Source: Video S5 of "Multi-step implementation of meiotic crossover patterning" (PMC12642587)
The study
The authors use live confocal imaging and super-resolution microscopy of the C. elegans germline to ask when and how recombination sites are chosen to become crossovers during meiotic prophase.

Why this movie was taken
To follow a crossover-site marker relative to chromosomes in living adult hermaphrodites (about 18-24 h post-L4), immobilised in agarose channels at 20°C. The worms carry gur-3 and lite-1 mutations to reduce movement in blue light. Halo::COSA-1 (JF639 dye; appears magenta) is a pro-crossover factor; SYP-1::mNeonGreen (appears grey on white) marks the synaptonemal complex between paired homologous chromosomes. Single panel: maximum intensity projections of spinning-disk z-stacks showing many mid- to late-pachytene nuclei. The paper notes highly fluorescent granules in the gut. 40 frames, 1 min apart, 0 to 39 min by the printed clock. Scale bar 5 µm.

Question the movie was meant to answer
How does the COSA-1 signal behave over time within nuclei at different positions in the germline, and where is it relative to the SYP-1 signal?

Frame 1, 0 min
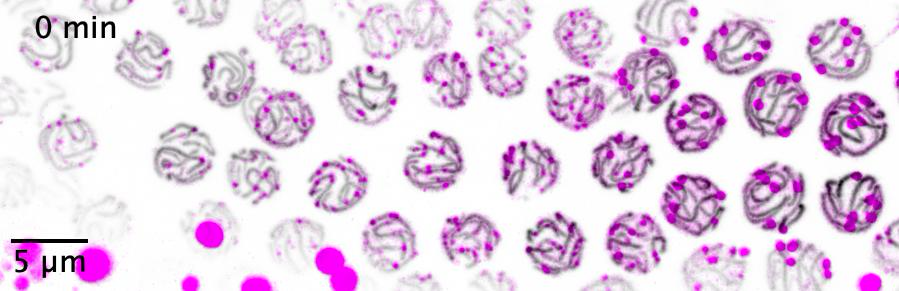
In the C. elegans gonad, germ nuclei move slowly from the distal end toward the proximal end as they progress through meiosis, so a row of nuclei can be read as a developmental timeline. By pachytene, each nucleus has aligned its six homologous pairs and zipped them together with the synaptonemal complex, marked here by SYP-1. Double-strand breaks outnumber crossovers, and other work shows that each pair normally ends with a single crossover, which later links the homologs so they segregate properly. COSA-1 concentrates at sites that are becoming crossovers. The movie asks whether its early foci persist, move or disappear before a few are chosen.

All stages of this selection are present at once. SYP-1 forms long continuous threads in most well-focused nuclei, so synapsis is established. The earlier nuclei carry small, weak COSA-1 foci, often more than six in the middle of the row, which are probably candidate intermediates. The late-pachytene nuclei instead hold a few large, bright foci on or beside SYP-1 threads; one enlarged nucleus shows about six, fitting one per pair, although projection can hide or merge foci. Diffuse COSA-1 also fills these later nuclei, suggesting a larger nuclear pool. The very bright bodies outside the nuclei are probably gut granules.

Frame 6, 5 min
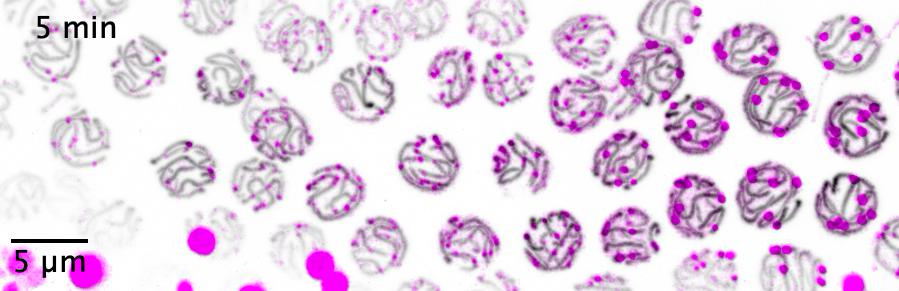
Late-pachytene nuclei are keeping their chosen sites while the paired chromosomes carry them around. In the large nucleus with about six COSA-1 foci, all six persist for the five minutes and stay bright; two close neighbours blur together at 2 min and separate again. In the next nucleus toward the proximal end, crowded foci resolve into six by 1-2 min, then two come together until about five can be distinguished. This is probably overlap in projection, not loss or fusion, because the SYP-1 threads are shifting too and the foci stay on or beside them. In other work, dynein moves C. elegans chromosome ends through SUN-KASH bridges in the nuclear envelope, fastest in early prophase and more slowly in pachytene [PMC6823321].

Earlier nuclei still carry many small, weak foci, and their threads rearrange from minute to minute. The brighter of these can be followed: a mid-row nucleus keeps one on an interior thread in every frame. Dimmer neighbours brighten and fade between frames, so intermediates seem to differ in stability, but selection among them is not yet visible. Persistence of the large foci suggests stable assemblies at committed sites, though molecules could still exchange within them.

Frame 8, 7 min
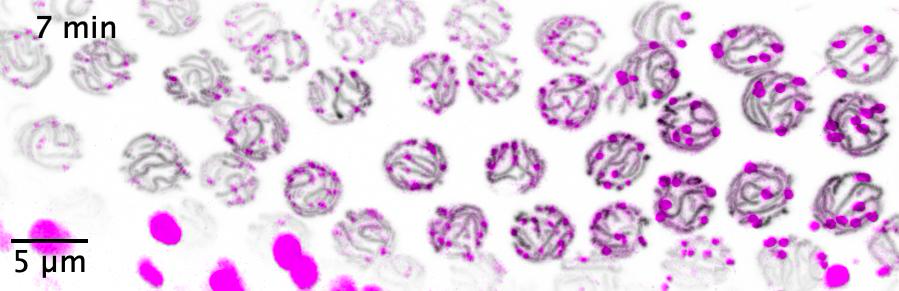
The worm, or at least this stretch of it, shifts between 6 and 7 min, so the main change is tissue movement rather than crossover selection. The most distal nuclei are displaced about 2.3 µm distally and mid-row nuclei about 1 µm, while the most proximal ones move 0.3 µm or less, stretching the row along the gonad. The neighbouring gut granules move the same way, pointing to body movement, probably residual body-wall muscle activity, rather than nuclei migrating on their own. Movement during the z-stack probably also explains the jagged SYP-1 threads and widened nuclei, so small foci that seem to appear or vanish at 7 min are unreliable.

Through this disturbance, late-pachytene nuclei keep their large, bright COSA-1 foci, mostly in recognisable arrangements and still on or beside SYP-1 threads. This fits sites firmly attached to the paired chromosomes. Earlier nuclei retain many weaker foci, and the bright focus on an interior thread of the mid-row nucleus also survives, but gains and losses among the dimmest cannot be judged across this shift.

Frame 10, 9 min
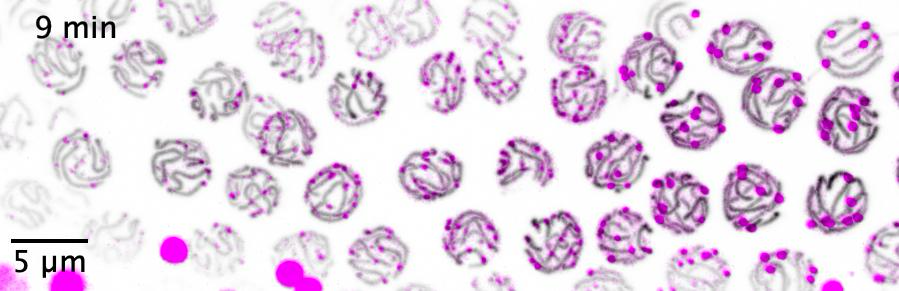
The gonad is relaxing back from the jolt. Distal nuclei move about 2 µm proximally, returning almost to where they were at 6 min, while the most proximal ones drift 0.5-0.7 µm distally, so the stretched row shortens. This again fits passive displacement by the body rather than nuclear migration. SYP-1 threads are smooth and continuous again by 8 min, supporting the view that their jaggedness came from movement, not damage to the synaptonemal complex. Faint nuclei emerging distally have probably just entered the imaged depth.

Late-pachytene nuclei come through with their large COSA-1 foci in much the same arrangement, including the cluster along one side of a proximal nucleus, so these sites withstand the disturbance.

Some weaker foci in earlier nuclei come through too. The mid-row nucleus keeps its bright interior focus, another nucleus keeps a focus at one edge and a nearby pair opposite from 7 to 9 min, and its neighbour holds three on SYP-1 threads from 8 to 9 min. The brighter intermediates are therefore also lasting structures on the paired chromosomes; their eventual fate remains unresolved.

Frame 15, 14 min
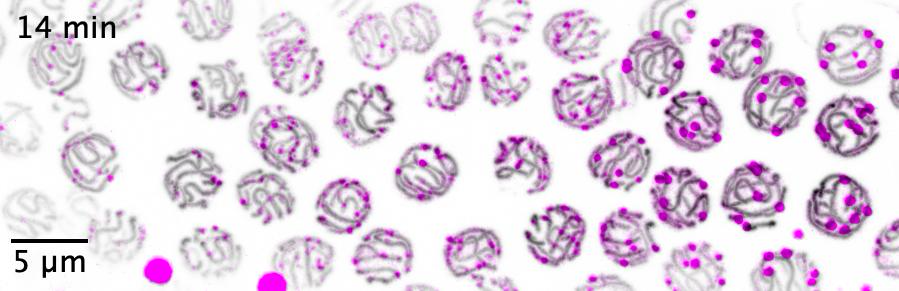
Late-pachytene nuclei are keeping six crossover sites while their chromosomes rearrange around them. In the most proximal nucleus of the lower row, clustered COSA-1 foci merge and separate, then resolve clearly into six by 13-14 min, as its splayed SYP-1 threads close into a rounder arrangement. The nucleus above also holds six, but one focus appears to leave its close neighbour and come to lie beside another by 14 min. Such changes of partner without a change in number support the earlier reading of overlap, not fusion. In an adjacent nucleus, foci stay near one end of a short projecting SYP-1 segment as it shifts, consistent with sites fixed along the chromosome.

Some earlier nuclei also hold durable foci: the mid-row nucleus keeps the one on its interior thread in every frame, and a distal nucleus keeps a pair at neighbouring thread ends. Thread motion still prevents a secure count of gains or losses among the weaker ones. Gut granules now drift distally while many distal nuclei move slightly proximally, so gut and gonad can slide past each other.

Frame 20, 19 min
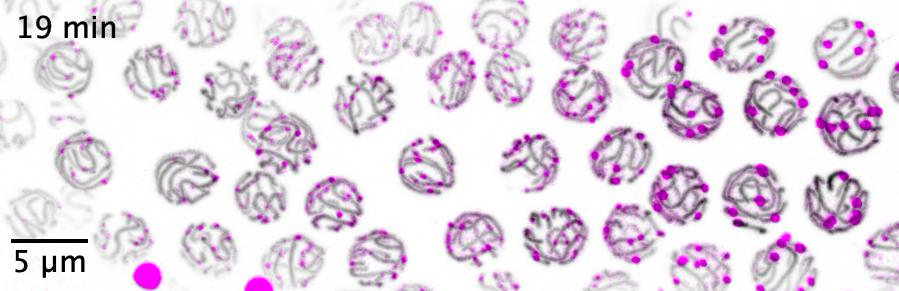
Some early-nucleus intermediates prove durable, while weaker ones flicker or fade. In a distal nucleus, two COSA-1 foci start side by side, blur together at 15 min, then separate by 16 min onto the tips of two different SYP-1 threads. They ride those tips through 18 min and lie close again at 19 min. They therefore appear to belong to different synapsed stretches. A weaker focus on a thread across the same nucleus dims below detection at 15 min, returns by 16-17 min and is barely detectable by 19 min; such flicker could mean that COSA-1 comes and goes at a site that itself remains, or that the site is being lost. A neighbouring nucleus keeps a focus at one edge and another in a curled thread throughout.

A nucleus at the border with the late ones already has six prominent foci, and a small seventh beside its central one is visible to 16 min but not distinct at 17-19 min. This could be an unselected intermediate losing COSA-1, or a weak spot hidden by thread motion.

Late-pachytene nuclei keep their large foci. In the most proximal nucleus of the lower row, the SYP-1 threads fan open again by 19 min and foci crowd to one side, so its rounder form at 14 min was temporary chromosome motion.

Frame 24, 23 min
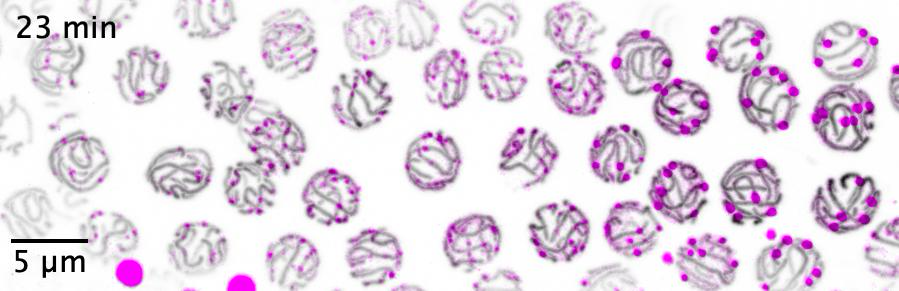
Late-pachytene nuclei keep the same six crossover sites while the chromosomes around them keep flexing. One nucleus holds six separate COSA-1 foci in nearly the same arrangement throughout; a tiny extra spot appears only at 21 min and is too brief to count as a new site. In its more proximal neighbour, two sites on the distal side blur into one from 20 min and separate by 23 min, when three pairs again make six, further supporting overlap rather than fusion.

The nucleus with the projecting SYP-1 segment draws it in toward the other threads, and its focus stays near one end. In the fanned nucleus, SYP-1 stays denser on a short hooked end beside its focus. Other work shows SYP-1 retracting to the short-arm side of a crossover site by the end of pachytene [PMC5384771], so this may be early chromosome-arm remodelling, though a folded thread could look similar.

In the distal nucleus with two foci at thread tips, that pair persists, while the weaker focus across from it returns faintly at 20 min and sinks again by 23 min. A third spot near the pair is bright only at 22 min. COSA-1 therefore holds steadily at some early sites and only briefly at others.

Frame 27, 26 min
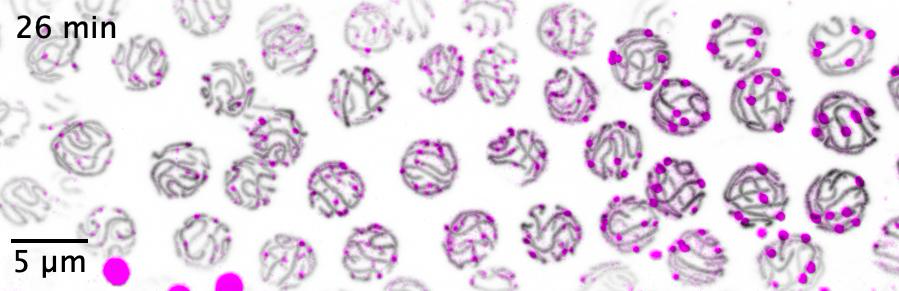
Committed crossover sites stay put on their chromosomes while late-pachytene chromosomes keep swinging around. The fanned proximal nucleus shows five distinct COSA-1 foci at 23 min; one broadens at 24 min, and six are separate by 25-26 min as its SYP-1 threads close back into a rounder arrangement. The sixth site was probably hidden behind another rather than newly made. In the nucleus above, two foci that are distinct at 25 min blur into one elongated spot at 26 min, showing the opposite case. A neighbouring nucleus keeps six sites as several shift inward from its edge, probably because its chromosomes rearrange or the nucleus turns.

SYP-1 also stays denser on short ends beside COSA-1, both at the hooked end and below a close pair of foci in an adjacent nucleus. Persistence through thread movement makes a chance fold less likely and modestly strengthens the short-arm enrichment idea.

Among earlier nuclei, the weak focus that had nearly vanished in the distal nucleus is clear again at 24 min, apparently on the same thread, and weaker at 25-26 min. It was therefore probably not dismantled: COSA-1 seems to leave and rejoin one lasting site. The brighter focus in that nucleus, now at the bend of a hairpin thread, persists.

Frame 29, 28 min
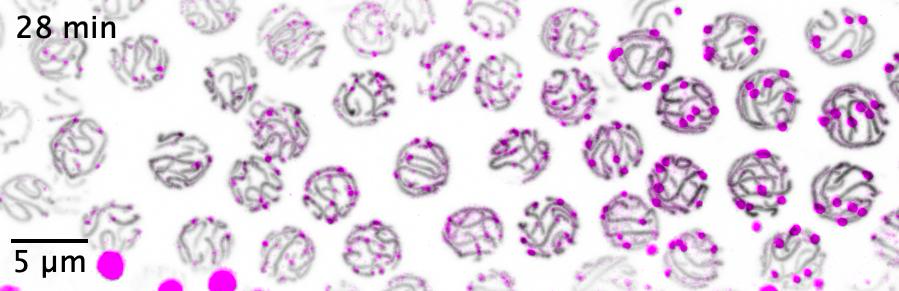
Late-pachytene nuclei still hold their chosen crossover sites as chromosome motion alternately hides and reveals them. In the proximal nucleus where two COSA-1 foci had blurred into one elongated spot at 26 min, a separate focus emerges beside it at 27 min and six are distinct by 28 min, three of them grouped on the proximal side. This confirms that the blur was overlap, not fusion. The once-fanned nucleus below also keeps six.

In a more distal neighbour, one focus closes from roughly 1.1 to 0.6 µm from another in two minutes, yet both stay separate. The two sites probably lie on different homolog pairs being moved past each other.

The short, dense SYP-1 end survives beside the close pair of foci, even as that pair blurs and separates again. This keeps short-arm enrichment plausible but does not show it increasing.

In the distal nucleus, the focus at the hairpin bend persists, whereas a weak spot beside it is clear only at 27 min and the focus on the thread across from it dims by 28 min. Another early nucleus keeps a bright focus at its edge. Stable and briefly occupied sites thus coexist within one nucleus, but no weak focus is seen growing into a large one.

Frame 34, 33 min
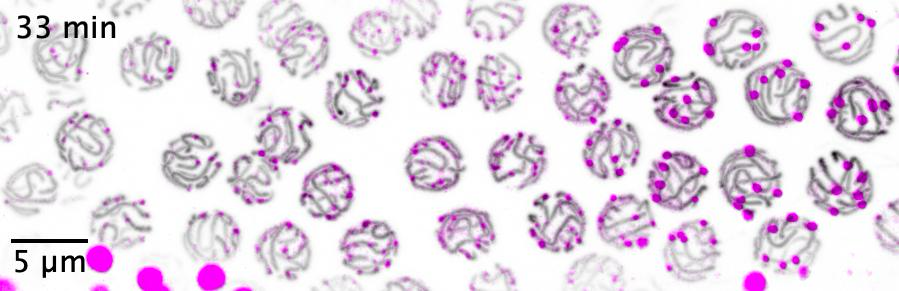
Late-pachytene nuclei still hold their six crossover sites, and one now shows more clearly how a site may divide its chromosome into unequal domains. In the once-fanned proximal nucleus, all six COSA-1 foci persist as the SYP-1 threads splay again from 31 min. The hooked SYP-1 end straightens and curls while its focus rides with it. SYP-1 stays dense from the focus to the nearby tip but is paler beyond it, through several thread shapes. That makes a chance fold still less likely and fits enrichment on the shorter side of a crossover. Other dense tips there lack a clear adjacent focus, so which arms they belong to is uncertain.

In the nucleus above, two sites blur into one elongated spot from 31 min, probably by overlap again. In its distal neighbour, a close pair swings around and then separates from about 0.6 to 1.2 µm, so the two sites are not bound together.

In the distal nucleus, the hairpin focus stays in every frame while the weaker one on the thread across from it brightens and dims repeatedly at nearly the same place. Another early nucleus keeps its bright edge focus. No weak focus is seen being promoted.

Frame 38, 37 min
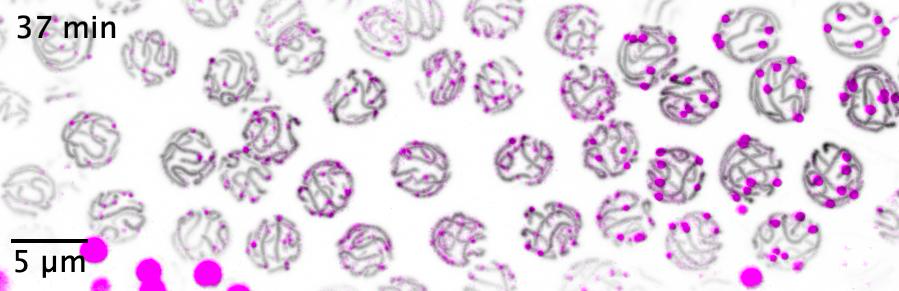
Late-pachytene nuclei still hold six crossover sites each, and an ambiguous case from the last interval now resolves. In the proximal nucleus above the once-fanned one, the elongated COSA-1 spot at 33 min looks like a single focus at 34 min, then opens into two at 35 min. With its neighbour these make three in a row at 36 min, and two overlap again by 37 min. The sites were superimposed, as suspected, neither fused nor newly made. In its distal neighbour, one focus moves about 0.8 µm inward from the edge while the other five stay roughly in place, so single homolog pairs move independently.

The once-fanned nucleus keeps six foci and its dense SYP-1 hook beside one, with no clear further enrichment. A bright spot touches the edge of another nucleus at 33-34 min and stands clear of it again by 36 min. It has been drifting between nuclei since well before, so it is an extranuclear granule, not a lost crossover site.

In the distal nucleus, the hairpin focus persists, while the weak focus on the opposite thread vanishes at 36 min and returns at 37 min. That fits COSA-1 briefly leaving a site that itself remains. Another early nucleus keeps its bright edge focus; no promotion is seen.

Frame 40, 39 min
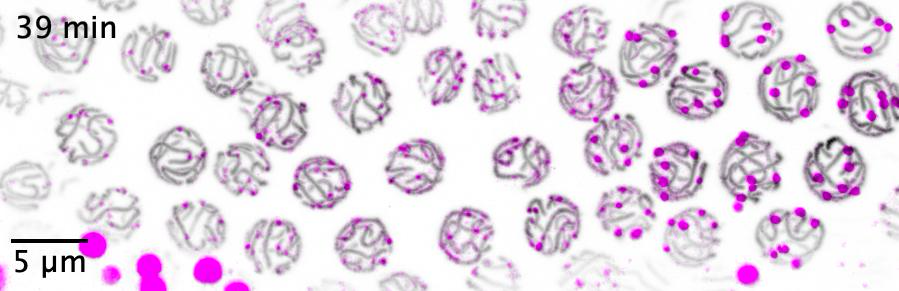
Committed sites last to the end of the recording. The once-fanned nucleus keeps six COSA-1 foci and its dense SYP-1 hook, and in the nucleus above, the pair overlapping at 37 min separates enough by 38-39 min for six to be discerned. A more distal late nucleus crowds three smaller foci together beside three large ones; a seventh, paler spot lies outside its threads and is probably extranuclear.

Earlier nuclei also shift independently: one moves about 1.1 µm obliquely, partly proximally, while its neighbour moves about 0.8 µm distally, suggesting local rearrangement within the shared germline cytoplasm rather than a whole-body jolt. A bright focus where two nuclei met travels with the upper one, so it belongs there. That nucleus also draws in a splayed SYP-1 thread. Its distal neighbour retains three weaker foci, among them the steady one at the hairpin bend and the flickering one on the opposite thread.

Overall, late sites persist and ride their chromosomes. Some early foci last tens of minutes while others flicker within a minute or two, but no nucleus is securely seen selecting its final six.

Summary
The gonad lays meiotic progression out in space. Germ nuclei advance from distal to proximal, so earlier and later pachytene nuclei share the view. SYP-1 threads mark homologs already zipped together. Earlier nuclei carry many weak COSA-1 foci, probably recombination intermediates, whereas proximal nuclei carry about six large ones, fitting one crossover per homolog pair. This contrast is present at 0 min and remains at 39 min.

A body movement at 6-7 min pushed the distal nuclei about 2 µm distally; they were back by 9 min, and the large foci were undisturbed. Late nuclei then kept their sites as chromosomes swung about. Foci overlapped and separated repeatedly (13-14, 20-23, 26-28 and 31-39 min), so apparent mergers were mostly projection effects. One proximal nucleus splayed and closed its threads repeatedly while keeping six sites. Early foci behaved in two ways. Some were durable: a mid-row nucleus kept one on an interior thread for about 30 min, and a distal nucleus kept one at a thread tip, later at a hairpin bend. Others blinked: a weaker focus in that distal nucleus nearly disappeared at 15 and 19 min, was clear again at 24 min, vanished at 36 min and returned at 37 min. In other work, dynein pulling on chromosome ends drives prophase chromosome motion, which is slower in pachytene than earlier [PMC6823321].

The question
The movie answers much of this. Large COSA-1 foci in late-pachytene nuclei persist, lie on or beside SYP-1 threads and travel with them; the frames at 9, 23, 28 and 39 min show this best. Earlier nuclei carry weaker, more numerous foci, also mostly along SYP-1. Some stay at one place on a thread for tens of minutes; others come and go within a minute or two, some of them at nearly the same place, which suggests that COSA-1 binds intermittently at lasting recombination sites. The positional gradient suggests that many intermediates give way to a few crossover sites, but no nucleus is securely followed through that choice. Chromosome motion, one-minute spacing and projection limit tracking of the weakest foci and cannot place them precisely relative to the synaptonemal complex. Diffuse COSA-1 falls to about half or less in most mid and late nuclei, as dye bleaching could do, so a slow decline of weak foci cannot be read as selection.

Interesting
1. SYP-1 is dense between one COSA-1 focus and a nearby thread tip throughout (0-39 min), without clear increase. This may be early short-arm enrichment at a designated crossover; SYP-1 retracts to the short arm by the end of pachytene [PMC5384771]. Confidence is moderate to low, since folding could mimic it. Tracing threads in 3D with chromosome-end markers, with and without COSA-1, would test it.

2. A nucleus at the border between early and late types keeps six prominent foci throughout, while a small seventh beside its central one is seen to 16 min and is not distinct at 17-19 min, with at most faint spots nearby later. It may be an unselected intermediate losing COSA-1. Confidence is low, because blinking, bleaching or overlap could also hide it. Faster 3D tracking, with a second marker of recombination intermediates such as MSH-5, would show whether the site itself disappears.

3. Neighbouring nuclei move independently, even in opposite directions along the gonad (37-39 min). Cytoskeletal forces or cytoplasmic flow in the shared syncytium could move them. The motion is clear but its cause is a guess. Tracking nuclei with a cytoplasmic flow marker after acute dynein or actomyosin inhibition would separate these.

